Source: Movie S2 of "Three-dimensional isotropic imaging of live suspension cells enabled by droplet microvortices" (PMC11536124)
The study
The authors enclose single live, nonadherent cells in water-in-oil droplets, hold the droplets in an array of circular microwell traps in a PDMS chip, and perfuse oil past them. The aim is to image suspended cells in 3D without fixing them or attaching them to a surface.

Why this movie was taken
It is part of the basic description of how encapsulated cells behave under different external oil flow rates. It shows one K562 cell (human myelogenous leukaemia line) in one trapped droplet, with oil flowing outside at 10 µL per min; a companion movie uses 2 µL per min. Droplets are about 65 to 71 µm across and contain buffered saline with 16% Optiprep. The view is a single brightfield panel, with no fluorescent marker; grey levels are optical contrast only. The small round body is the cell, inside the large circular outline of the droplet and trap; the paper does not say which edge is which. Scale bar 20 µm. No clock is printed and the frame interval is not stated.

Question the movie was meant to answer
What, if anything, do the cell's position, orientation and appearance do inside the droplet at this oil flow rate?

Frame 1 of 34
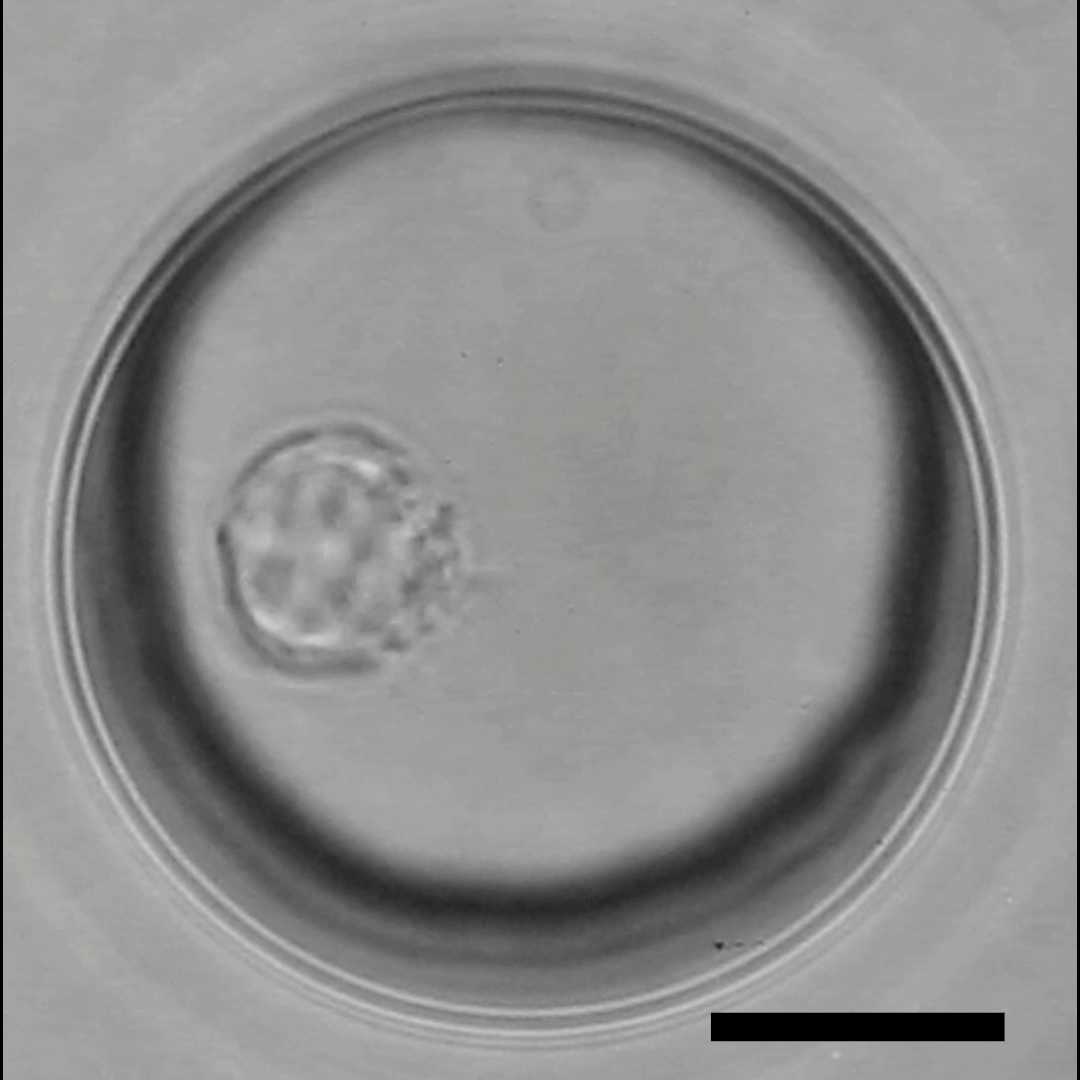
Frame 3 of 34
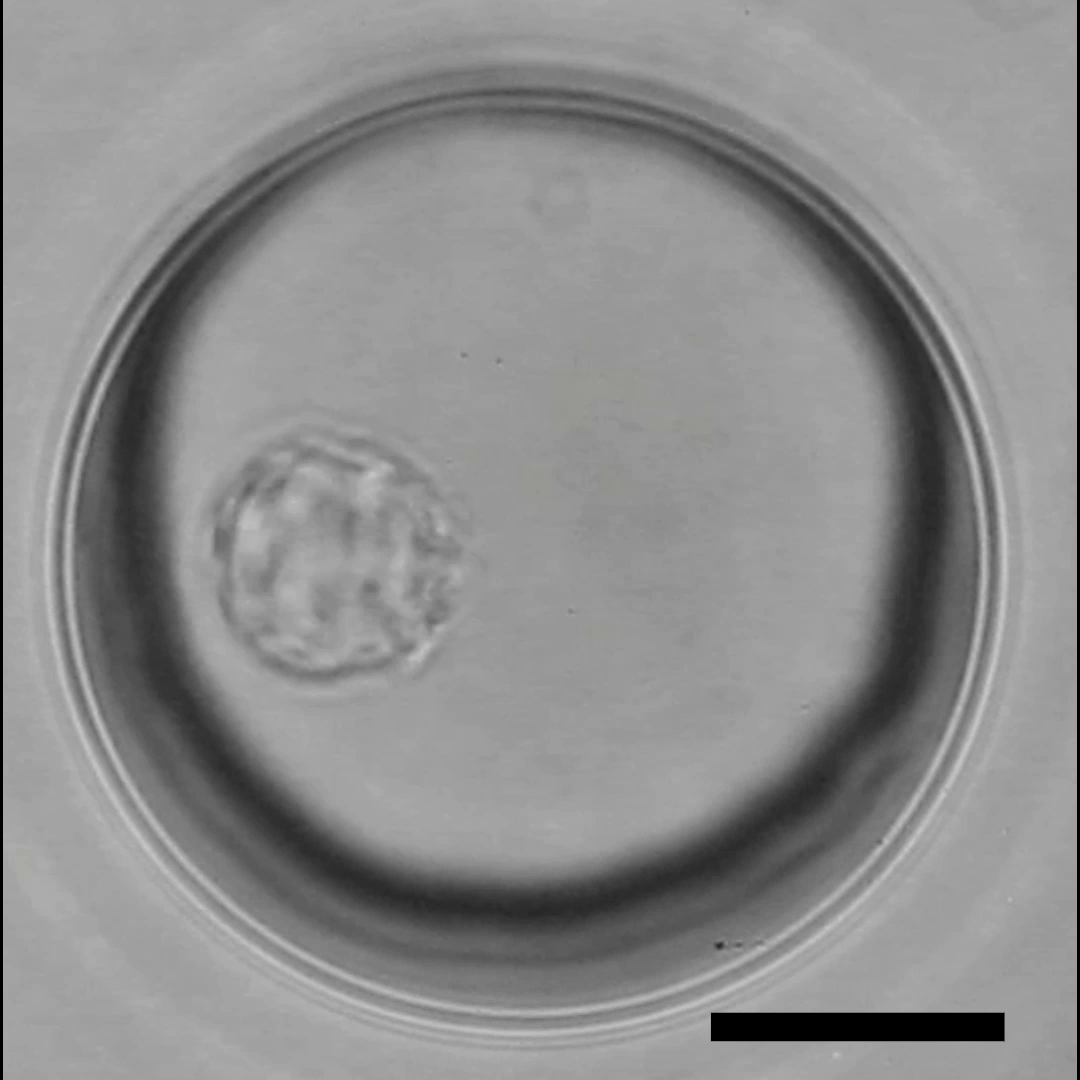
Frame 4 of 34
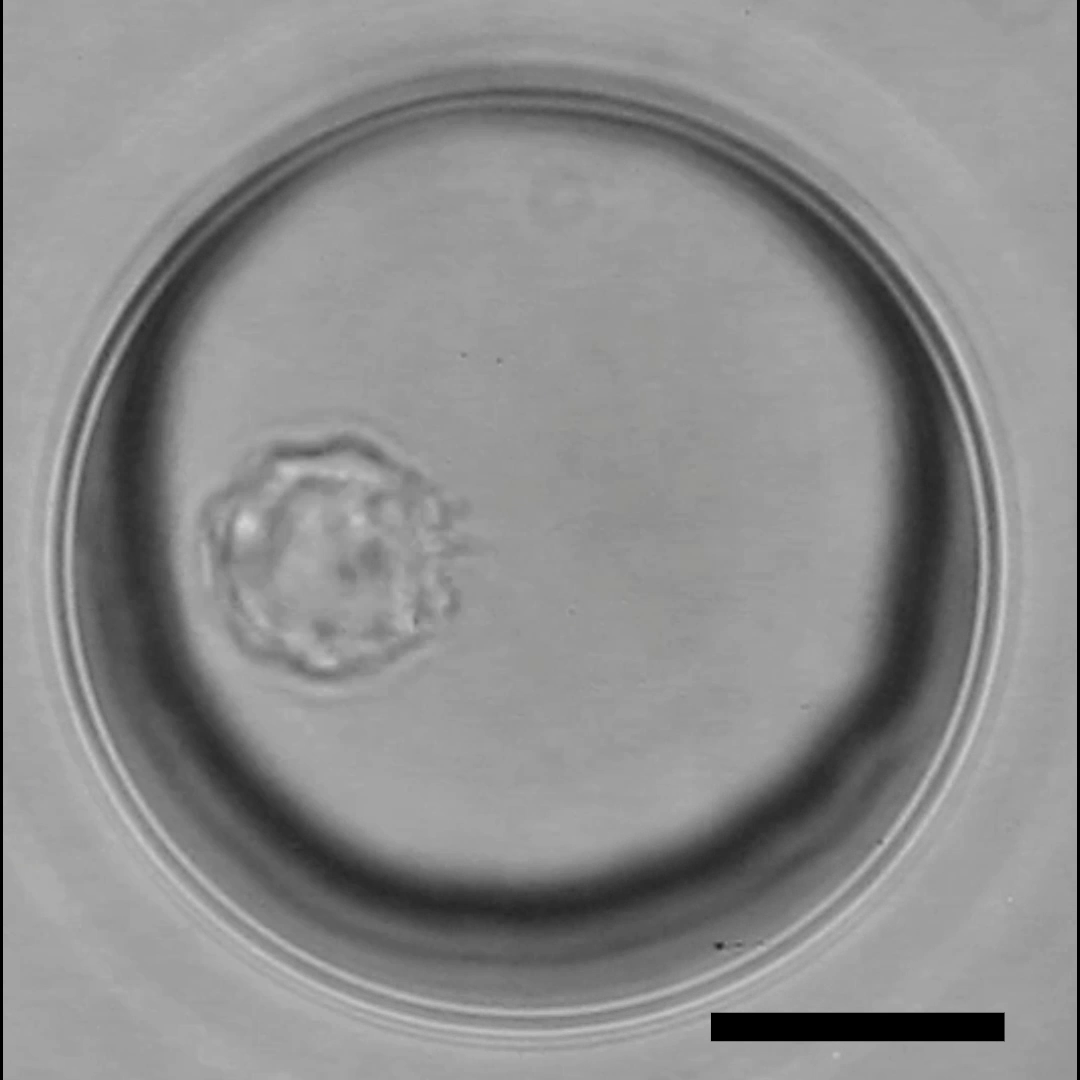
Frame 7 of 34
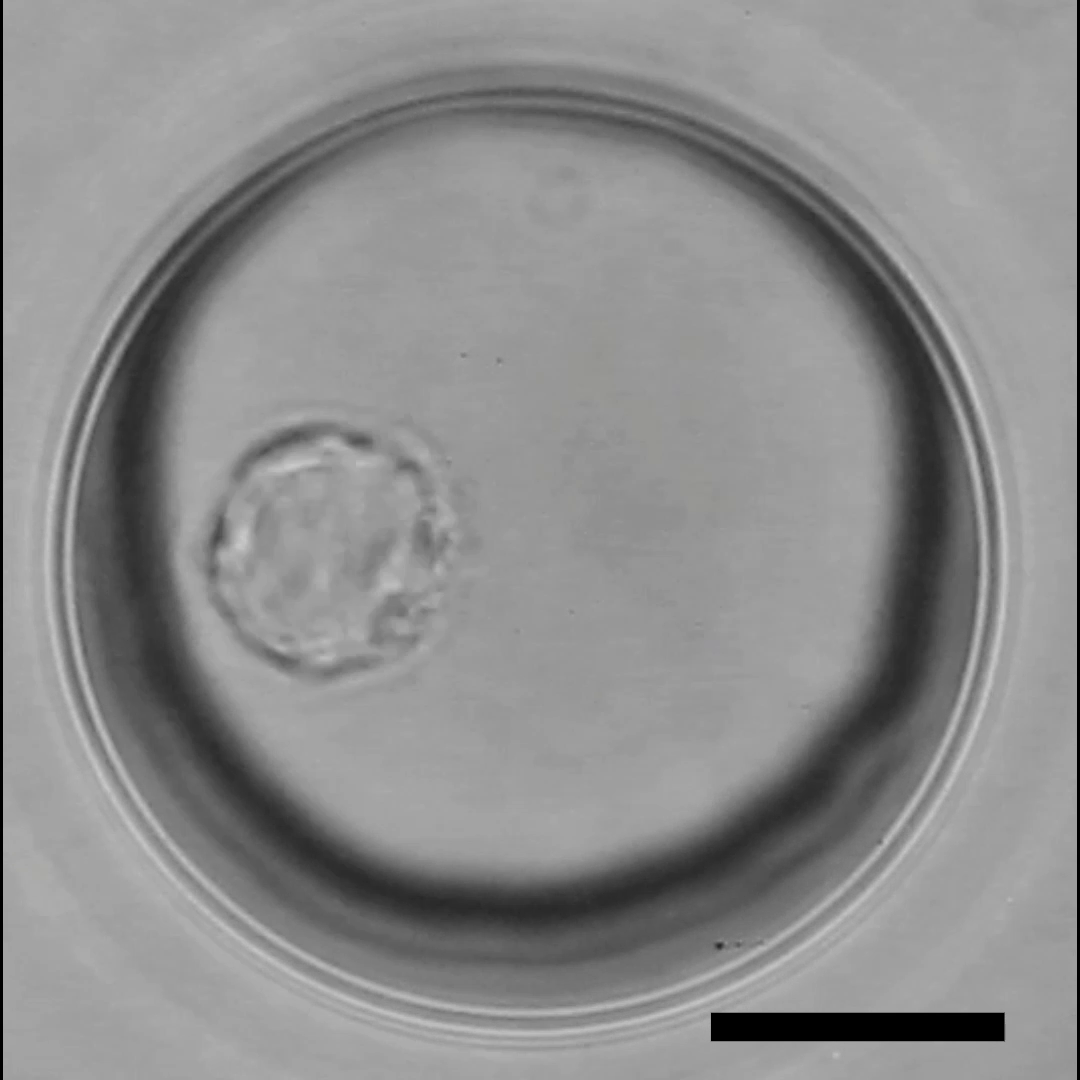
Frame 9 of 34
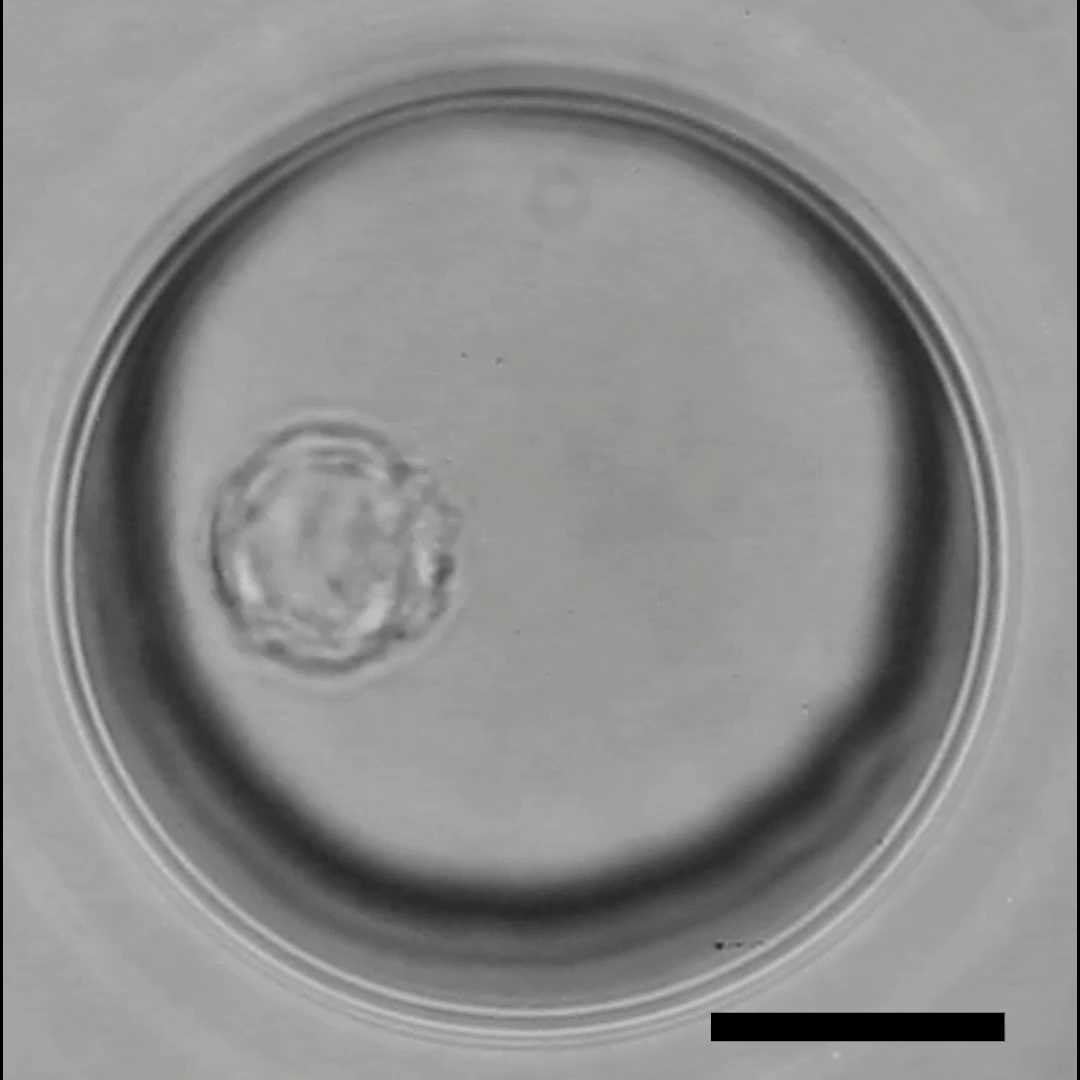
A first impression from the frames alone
Steady out-of-plane roll in place, with the same views returning about every twelve frames. The frames show one fixed order of views three times: ragged pole (1, 13, 25), scalloped outline with fine projections (3-4, 15-16, 27-28), granular cluster beside the pole (6-7, 18, 30), clean round section (7, 19, 31) and cleft beside the cap (9-10, 21-22, 33-34). The cap never travels round the outline and the cell is not carried around the droplet. A bright spot slides the same way along the margin in each round. Inference: a nearly rigid cell rolls about an axis close to the image plane at roughly 30 degrees per frame, probably under viscous torque from saline stirred by the outside oil. At this scale inertia is negligible, so steady turning needs a continuing torque. A suspended cell could therefore be viewed from all sides without contact, which also means that long exposures or z-stacks at this flow would be blurred.

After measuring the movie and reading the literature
Droplet-held leukaemia cell rolls steadily in place
A leukaemia cell held in a water droplet rolls over and over almost on the spot while oil flows past, showing nearly the same face about every twelve frames, which is exactly what the authors built the device to do and report.

What cannot be tested comes first. No movie with the oil stopped or reversed exists, so these files show that the cell rolls, but not what drives it. They also carry no clock.

The first reader's observation is correct for this one cell, over 2.8 turns. The cell stays where it is in the image plane, its centre moving at most 0.6 µm, while its texture runs through a fixed order of views. Autocorrelation has one clear peak at 12 frames (0.66; fitted period 11.92), well above shuffled frame orders (0.29), and the saline beside the cell has none. Four of four named sets of views match by eye.

The reading as out-of-plane roll is also supported, in 3 of 3 movies. The ragged pole stays on the right, so the cell is not spinning like a record. At 2 µL/min, where a turn takes 38.9 frames, features climb on one face and descend on the other. In the stained-nucleus movie, features travel vertically about five times faster than horizontally, and the opening view returns once near the end. Stationary reshaping would not do this. Views in the two brightfield movies follow the same order (0.123; shuffled maximum 0.083; reversed 0.043). So about 30° forward per frame is likely, and the two movies probably show the same cell. A dust comparison could not prove the same trap.

The cause comes from the paper. It names droplet microvortices in its title, cites Movies S1 and S2 as showing faster rotation at higher flow, draws the roll axis in Fig. 1C and plots speed against flow in Fig. 1G. It says faster flow harms imaging, and SI Fig. S5E plots the small periodic displacement. The nearest other paper opened, PMC8304737, already describes cells spinning and orbiting in droplet vortices.

Several measurements fit less neatly. The period ratio in frames is 3.3 rather than about 5, with frame intervals unknown. The half-turn mirror test found no match, though it had no positive case. Views return imperfectly: 0.34, 0.13 and 0.02 after two, three and four turns in the slow movie, 0.26 after two in the fast one. Small tilts and shifts recover part of this, without a steady tilt. Axis wander or slow surface change remains open, and is all that is left as new.

Verdict: real, correctly explained, and the central result of the source paper.

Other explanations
1. Active reshaping while the surface stays still (<2%). For: outline and texture change, and returns are imperfect. Against: streaks travel right across the cell in S1, nuclear features travel across in S3, and whole-cell texture returns at lag 12. Surface beads were not used.
2. In-plane spinning (<1%). Against: the ragged pole stays on the right; vertical and horizontal kymographs differ in both S1 and S3.
3. Looped frames or focus cycling (<1%). Against: no background periodicity; second return imperfect.
4. Unseen reverse or multiple turns per frame (about 5%). Against reversal: the order test. Multiple forward turns per frame can be closed only by a clock.
5. Small orbit along a streamline as well as spin (possible, about 30%). In S1 the centroid swings vertically about once per turn, total range 1.5 µm; an irregular shape turning would do the same. Depth motion is unseen.

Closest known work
PMC11536124 (source, opened): the same phenomenon, movie and mechanism. Left as new: only the period in frames and the per-turn loss of similarity.
PMC8304737 (passages opened), the nearest other paper: MCF-10A cells in water-in-oil droplets spin and orbit in the internal vortex dragged by the outer phase; in its model a cell starting at the stagnation point spins in place. Differs: moving droplets in a channel, another cell line, no tomography.
Seen as abstracts only: PMC5017491 (hydrodynamic rotation in channels), PMC5323858 (dielectrophoretic rotation for 3D imaging), PMC6187528 (axis and speed from one camera).

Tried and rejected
- First segmentation broke in several frames; replaced.
- Half-turn mirror test: no match at lag 6 (-0.05). Uninformative, since brightfield here shows a focal section, and the test had no positive case.
- First cross-movie script printed nothing; rerun at lower resolution.
- Same-droplet test by dust: one pair of specks matches clearly (0.96, next 0.60), but other patches disagree in offset and a blank control patch reached 0.69. Such dust may also sit in the optics, so it does not prove the same trap. My earlier 'same droplet' is narrowed to 'probably the same cell', resting on the view-order test.
- The offsets between movies hint at a few per cent difference in display scale despite equal scale bars, so distances in µm carry about that error.
- Period in seconds: not attempted, as no frame interval is given.

